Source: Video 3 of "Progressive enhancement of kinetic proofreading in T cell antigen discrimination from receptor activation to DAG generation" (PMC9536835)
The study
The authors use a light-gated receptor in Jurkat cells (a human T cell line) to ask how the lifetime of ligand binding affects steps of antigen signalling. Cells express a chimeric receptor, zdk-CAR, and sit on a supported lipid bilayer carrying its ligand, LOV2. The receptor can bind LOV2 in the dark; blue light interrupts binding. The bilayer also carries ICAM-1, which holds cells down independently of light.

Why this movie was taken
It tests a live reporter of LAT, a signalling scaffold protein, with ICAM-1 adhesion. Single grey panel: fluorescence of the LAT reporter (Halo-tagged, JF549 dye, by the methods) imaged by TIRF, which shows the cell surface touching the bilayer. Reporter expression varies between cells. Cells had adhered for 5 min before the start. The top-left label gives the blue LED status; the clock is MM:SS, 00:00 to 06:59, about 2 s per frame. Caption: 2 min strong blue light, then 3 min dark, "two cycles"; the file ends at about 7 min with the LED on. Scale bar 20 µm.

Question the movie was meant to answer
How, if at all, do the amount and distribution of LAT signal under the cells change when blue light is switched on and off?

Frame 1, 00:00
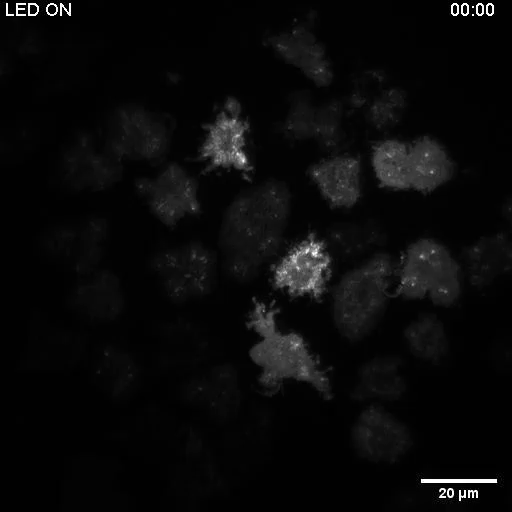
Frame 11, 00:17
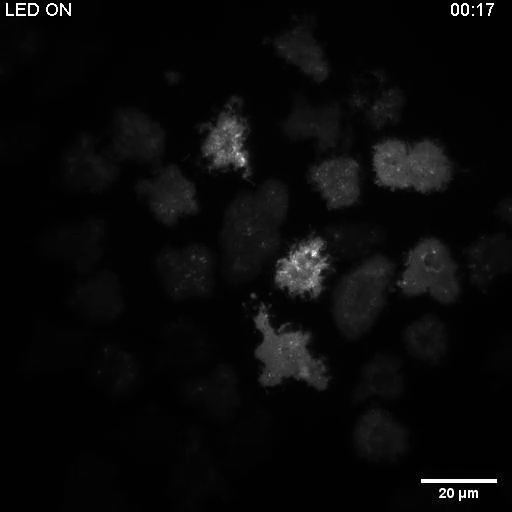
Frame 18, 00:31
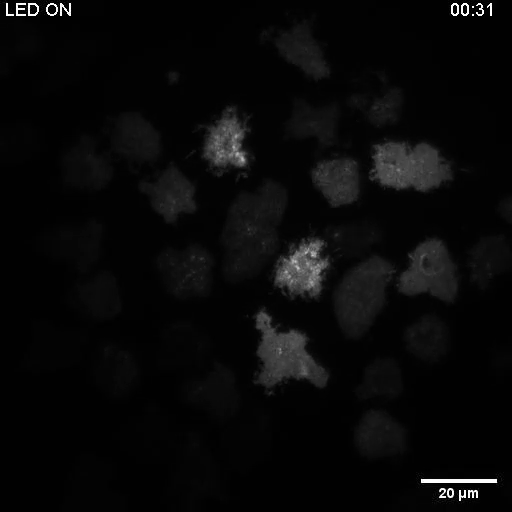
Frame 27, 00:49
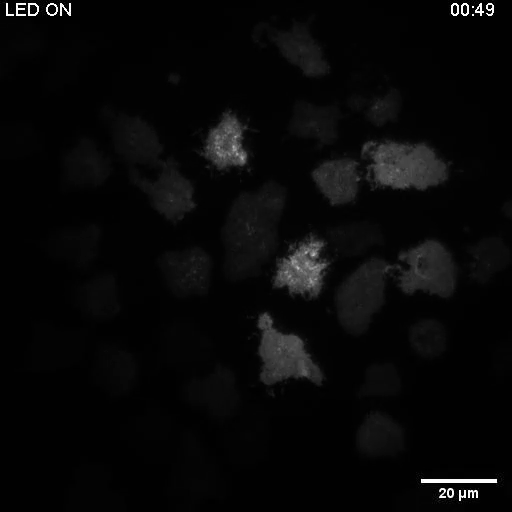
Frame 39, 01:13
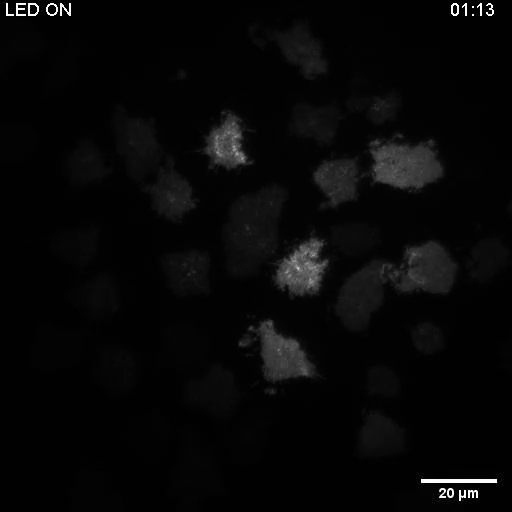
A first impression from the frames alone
Contact area follows receptor binding reversibly although ICAM-1 is always present. The background presents ICAM-1 as holding cells down independently of light. In the notes' measurements, footprints shrink to about 68% of starting area in the first light phase, recover to about 96% in the dark and fall to about 64% in the second. Half-change lags puncta loss (about 37 s versus 21 s, then 32 s versus 17 s). ICAM-1 therefore holds cells but does not set the spread area. Receptor signalling to actin is a likely cause. Loss of zdk-CAR/LOV2 bonds as mechanical tethers is a rival. Most of the change in summed LAT per cell is then contact geometry, which would confound total TIRF intensity as a LAT readout.

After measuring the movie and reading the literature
T cell footprints shrink when receptor signalling stops
When blue light breaks the receptor's hold on its ligand, the patch of T cell touching the surface shrinks by about a third within two minutes (17 of 17 measured cells) and spreads back in the dark, although a light-independent adhesion molecule is always present; the same group had already reported light-gated spreading for this receptor.

What cannot be tested here comes first: no deposited movie has a membrane dye, reflection image, light-insensitive ligand or signalling-dead receptor. The shrinkage is seen; its cause is inferred.

When blue light breaks the zdk-CAR/LOV2 bond, Jurkat cells pull in their edges, and in the dark they spread again. The first reader's numbers hold. With a threshold that follows each cell's own brightness, median LAT footprint goes to 0.70, back to 0.91, then to 0.64 of its start, in the same direction in 17 of 17 measured bright cells in every phase. Steepest-edge tracking agrees in 9 of 9, though two cells barely regrew. Uniform dimming or bleaching cannot produce this; a fixed threshold overstates it.

Zap70 cells in Video 2 shrink in 11 of 11, and the 10 that stayed trackable all regrow and shrink again. The single cells of Videos 5 and 6 fall to about 0.55 and 0.50. The DAG movie is weak, 19 of 30, and Video 1 cannot be tested.

The paper gives LOV2 a 3.3 s lifetime. LAT spots half-vanish here by 10-18 s and area by 32-36 s, later in 15 of 17 cells in each light phase; in the dark the order is unresolved. That suits collapse of a signal-maintained lamella, but slow mechanical recoil would also lag, and shrinkage does not scale with spot loss between cells. I put signalling at about 60%.

That ICAM-1 holds cells without setting spread area is fair and expected: Jurkats do not spread on ICAM-1 alone. Area is a median 63-65% of the change in summed LAT, but under half in about a quarter of cells in light 1; the rest is a reversible fall in density. As criticism of the study it misses, because the authors average pixel intensity inside a reflection mask redrawn each frame.

Fig 2D shows smaller inactive ICAM-1 cells without comment, and cytoskeletal rearrangement is mentioned for a slow decay term. More decisively, the group's 2019 paper says cells with this receptor 'spread onto the SLBs in a blue-light-gated fashion' and measures area by reflection microscopy. What remains new is the size and timing on ICAM-1 instead of antibody.

Fig 2D hints that contraction is stronger on ICAM-1, but from one cell per condition with unequal ligand release. The reflection images taken in these runs, compared between adhesions and with a signalling-dead receptor, would settle it.

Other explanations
1. Loss of receptor-ligand bonds as mechanical tethers (about 25% as main cause; may contribute). For: without secondary adhesion cells detach when bonds are lost (Fig 2B text). Against: bonds go in 3.3 s but area takes 32-36 s; PP2 note. Slow recoil after bond loss is not excluded.
2. Membrane lifting out of the TIRF field without true retraction (about 10%; may explain part of the density fall). For: core density falls and recovers. Against: the steepest edge moves inward in 9 of 9 bright cells. Reflection images were taken in such runs but are not deposited.
3. Bleaching or threshold artefact: rejected as main cause, because the threshold is scale-free and area recovers in 17 of 17 cells. Dimmer cells shrinking more means some size bias may remain.
4. Direct blue-light effect (about 5%). Untested here. Against: recovery in the dark; in Fig 2D one antibody-held Zap70 cell and one LAT cell look nearly unshrunk by eye after the same inactivation, though LOV2 was less released there. The 2019 no-LOV2 control shows no light-dependent occupancy or DAG change but does not state area.

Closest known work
Nearest: PMC6488292 (Tischer & Weiner 2019, opened). Same lab, same zdk-CAR/LOV2 design in Jurkats. Text: cells spread in a blue-light-gated fashion; Fig 1-figure supplement 2 and Video 5 report RICM cell area, larger for longer ligand half-life, with cells staying attached. Same: area tracks receptor binding despite light-independent adhesion. Differs: that adhesion was anti-beta2-microglobulin antibody, not ICAM-1; I read the text, not the plotted figure. Left as new: only the size and timing of the change on ICAM-1.
PMC6154019 (opened): ICAM-1 alone does not induce Jurkat spreading; adding it enlarges area on patterned anti-CD3, not on homogeneous anti-CD3. Differs: fixed cells, no reversal.
PMC10523538 (opened): reversible light-driven TCR engager; passages found give no contact area.
PMC6488296, PMC10016228, PMC4657482, PMC5778112: search listings only, not opened.

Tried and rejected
Fixed-threshold area: inflated by dimming. Cell 17, one Video 2 cell and many Video 4 regions: tracking failed. Prediction that cells losing most spots shrink most: failed in both light phases. Area lag in the dark: not significant. Measuring Fig 2D from file: not reachable by script, judged by eye. Video 1 as independent outline: invisible in light. Six literature searches: no listed paper evidently measures reversible contraction on ICAM-1 after light-controlled ligand release.

